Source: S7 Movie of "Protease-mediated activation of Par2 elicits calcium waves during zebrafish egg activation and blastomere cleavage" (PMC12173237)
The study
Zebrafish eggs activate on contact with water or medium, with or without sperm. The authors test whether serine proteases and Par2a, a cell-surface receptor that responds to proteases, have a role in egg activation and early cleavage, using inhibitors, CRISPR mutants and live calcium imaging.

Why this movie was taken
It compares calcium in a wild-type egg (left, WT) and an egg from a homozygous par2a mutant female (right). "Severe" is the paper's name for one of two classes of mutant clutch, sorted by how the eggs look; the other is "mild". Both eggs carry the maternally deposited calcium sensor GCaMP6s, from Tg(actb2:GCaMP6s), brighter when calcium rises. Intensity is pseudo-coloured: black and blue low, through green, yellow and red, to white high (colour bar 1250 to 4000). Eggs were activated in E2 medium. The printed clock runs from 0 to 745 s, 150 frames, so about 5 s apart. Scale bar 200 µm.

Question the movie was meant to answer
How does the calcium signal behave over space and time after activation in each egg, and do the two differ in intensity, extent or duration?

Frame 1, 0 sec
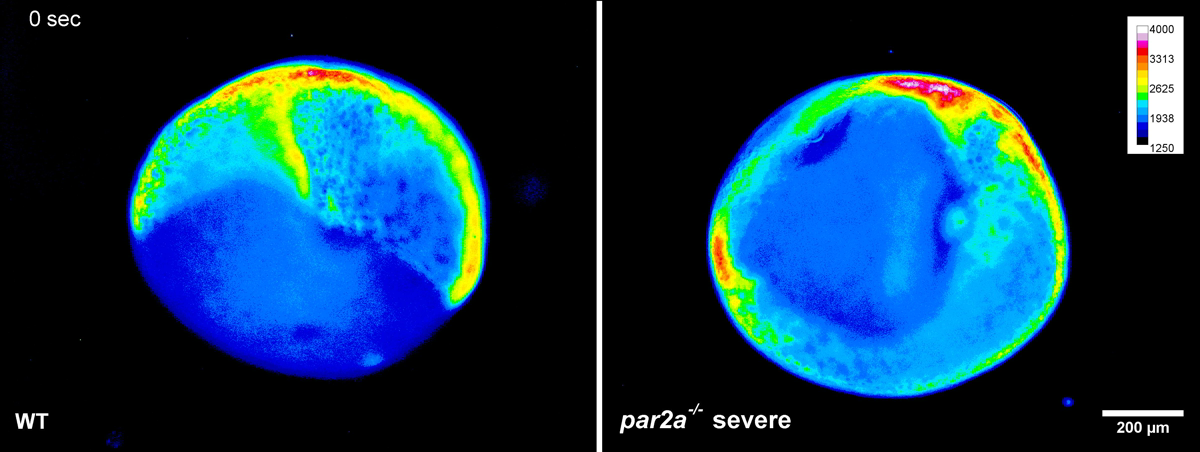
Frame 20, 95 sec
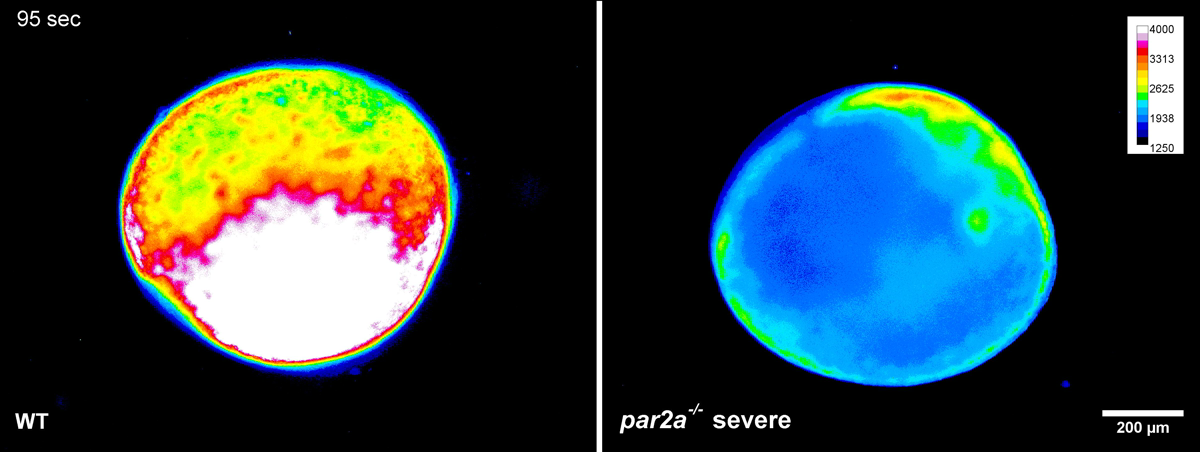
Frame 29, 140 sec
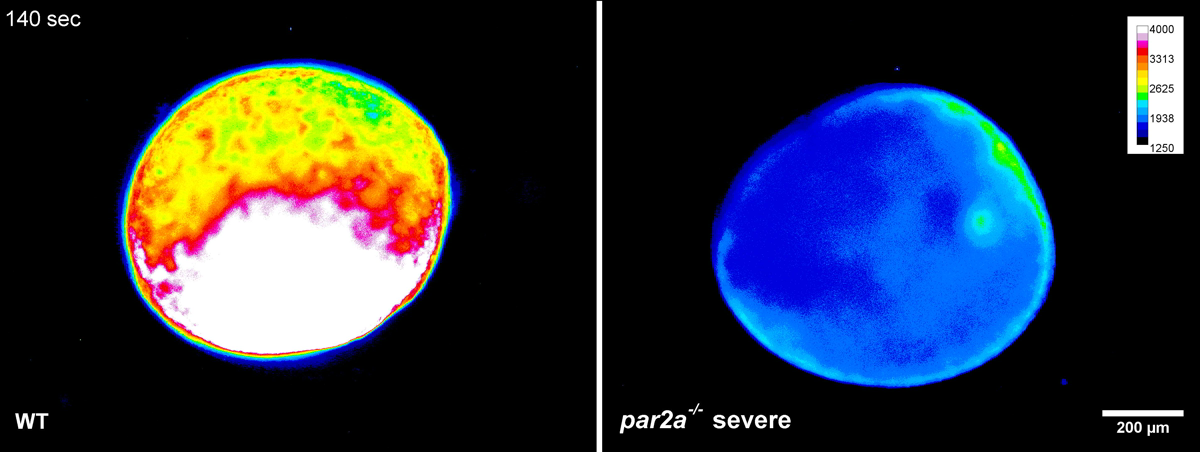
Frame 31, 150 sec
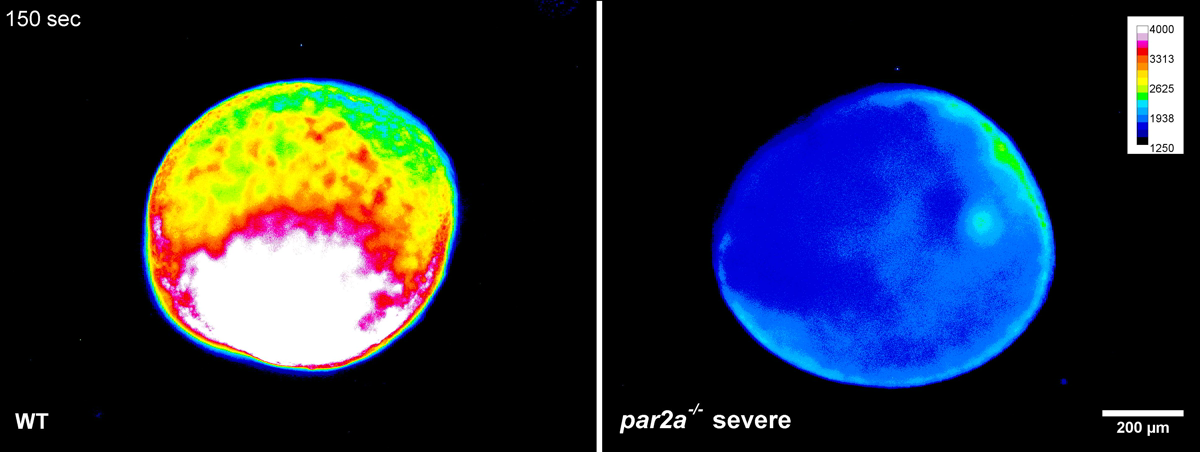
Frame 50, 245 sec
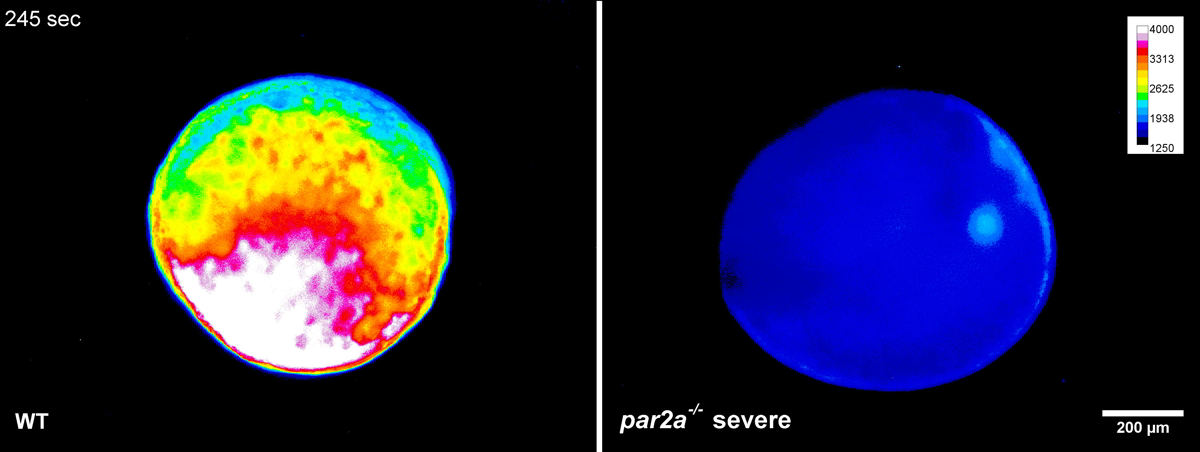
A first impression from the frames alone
The wild-type rise looks like two stages: a moderate first domain that nearly stalls, then a separate saturating wave that covers the rest. The mutant resembles the first stage alone. Seen: from 0 to 60 s the band's end on one wild-type flank barely advances. Over the same time, separate foci on the opposite lower flank ignite, merge, saturate and sweep across to it by about 105 s. The newly recruited half is much brighter than the half that was raised first, and the boundary between them then stays almost fixed until about 150 s. The mutant raises a rim domain and a tongue that also stop moving, and no saturating second front follows. Known: regenerative ER release normally carries the activation wave across a fish egg. Inference: crossing the egg may need a relay step beyond the first wave, such as secreted protease acting on Par2a and raising IP3 in cortex not yet recruited, and the mutant may lack this relay. A wave arriving from the hidden side, or thicker cytoplasm in the lower half, could look similar.

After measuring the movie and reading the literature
Calcium hot spots ignite ahead of wave
In one normal zebrafish egg, several separate calcium hot spots lit up ahead of the advancing edge and merged into a bright sweep over the rest of the egg, but the movies cannot show whether this is a separate second stage or that the par2a mutant lacks it.

The tests that would settle this, imaging from several sides before water contact with an unsaturated or ratiometric sensor, could not be run. What follows rests on one wild-type and one severe mutant egg, with five other movies opened for comparison.

When a fish egg meets water, calcium released from internal stores sweeps across it. The first reader proposed that the wild-type egg does this in two steps, a moderate domain that stalls and then a saturating wave, and that the par2a mutant keeps only the first.

The wild-type pattern is largely real. Round calcium spots appear ahead of the lower-right edge, 108 and 195 µm away at 5 s and another 143 µm away at 15 s. They merge within about 25 s into a front reaching the display ceiling, which meets the far flank by about 95-105 s. Meanwhile the left rim edge creeps at about 1.7 µm/s against about 6 µm/s for the new front. The newly recruited area ends far brighter (level 13.5 against about 8), and the boundary holds to 140 s, before a refocus or stage jump.

The two-stage reading is weaker. The first domain is still filling while the second spreads. The whole-egg mean shows no pause. Brightness at 120 s predicts brightness at 550 s (rho 0.84) but not arrival order (rho 0.02), which suggests a lasting difference between poles. Against my reading, areas low at the first frame tend to end brightest in three of four control eggs (rho -0.70, -0.44, -0.66). Of two other control eggs that begin early enough, S2 shows no second stage and S6 shows a partial match. The first domain's formation is unseen, so a stall cannot be proven.

The severe mutant reaches the ceiling at two rim sites within 10 s, then fails to spread and fades; the benzamidine egg behaves similarly. That argues against selective loss of a bright stage. The mild mutant, however, rises moderately over up to 59% of its area and never brightens further, as the first reader's idea would predict. The authors already report a puff that does not become a propagated wave, and favour amplification over initiation.

What is left as new is focal ignition ahead of the edge in one wild-type egg, which I did not find in the paper passages, figures or abstracts read. A deep or hidden-side front reaching the surface remains possible, since the spots begin blurred. The nearest published two-phase egg wave that I opened is in C. elegans, with a different geometry. A protease relay is untested.

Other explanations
R1. Front emerging from the hidden side or interior (about 25%). For: foci begin round and blurred while the neighbouring granular edge is sharp. Against: by 25-40 s the same area shows sharp granular detail, so near-side cortex is involved by then.

R2. True two-stage relay needing protease/Par2a and missing in mutants (about 12%). For: raised area (level 7 or above) peaks at 0.16 in the severe mutant, 0.29 with aprotinin and 0.60 with benzamidine, against 0.86-1.00 in WT/E2 eggs; the mild mutant (1 egg) is raised over up to 0.59 yet never reaches level 13, while its WT partner reaches 0.71 at level 13, which does look like a moderate rise without the bright one; IP3 raises signal in severe eggs. Against: the severe mutant and the benzamidine egg do reach the top levels locally (about 2% and up to 21% of the area) and then fail to spread or persist. Neutral: the aprotinin egg never reaches level 13, but nor does its E2 control.

R3. Display or sensor amount as sole cause (about 8%). For: widefield, non-ratiometric sensor, a fixed ceiling, contrast chosen per movie, camera offset unknown. Against: Fig 3A, on a 1,200-6,000 scale, shows what appears to be the same egg with the lower half clearly brighter.

R4. Refocus or stage jump: explains 145-150 s only.

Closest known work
Nearest opened: PMC12173237 (source; opened, read by passages). Same: mutant wave starts and fails to propagate; amplification rather than initiation. Differs: no WT foci ahead of the edge, no tiers.
PMC10655868 (opened by passages; C. elegans): biphasic fertilisation wave, a local burst at sperm entry over by about 5 s, then a slower global wave peaking at about 60 s. Same: local event then global wave. Differs: sperm-triggered, one site, no foci ahead of a front.
PMC12176225 (opened by passages; commentary): a Par2-triggered rise that spreads as a wave and reaches the antipode within 1 min; no two-stage account in what was read.
PMC4400597 and PMC7252351 (Drosophila; search openings only): single wave; Plc21C in propagation.
Lee et al. 1999 (zebrafish wave): cited in PMC12176225, not read.
Left as new: multifocal ignition ahead of the visible edge in one WT zebrafish egg; no match in the searches made, which covered only open PMC titles and abstracts.

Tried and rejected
- 'The bright half is bright because it was recruited second': not upheld as a general rule (arrival-level rho 0.02, +0.30, -0.19, +0.32), but t0-level correlations of -0.70, -0.44, -0.66 and -0.14 run the other way, so it is not excluded.
- 'The severe mutant shows the moderate stage only': rejected for this egg because its rim saturates. The mild mutant does fit that description.
- Whole-egg biphasic rise: one smooth acceleration found.
- Automated focus counts: the detector finds the visible S7 foci but also fires on granules and fixed bright structures, including in the mutant, so counts were not compared between eggs.
- The rim tracker is meaningless from about 95 s, once fronts merge.
- The first all-movie map script gave no output; rerun at half resolution. S2, S3 and S6 have no printed colour bar in the frames viewed, so they are compared by colour level only.
- S1 uses another colour scale and has a gap; inspected by eye only.

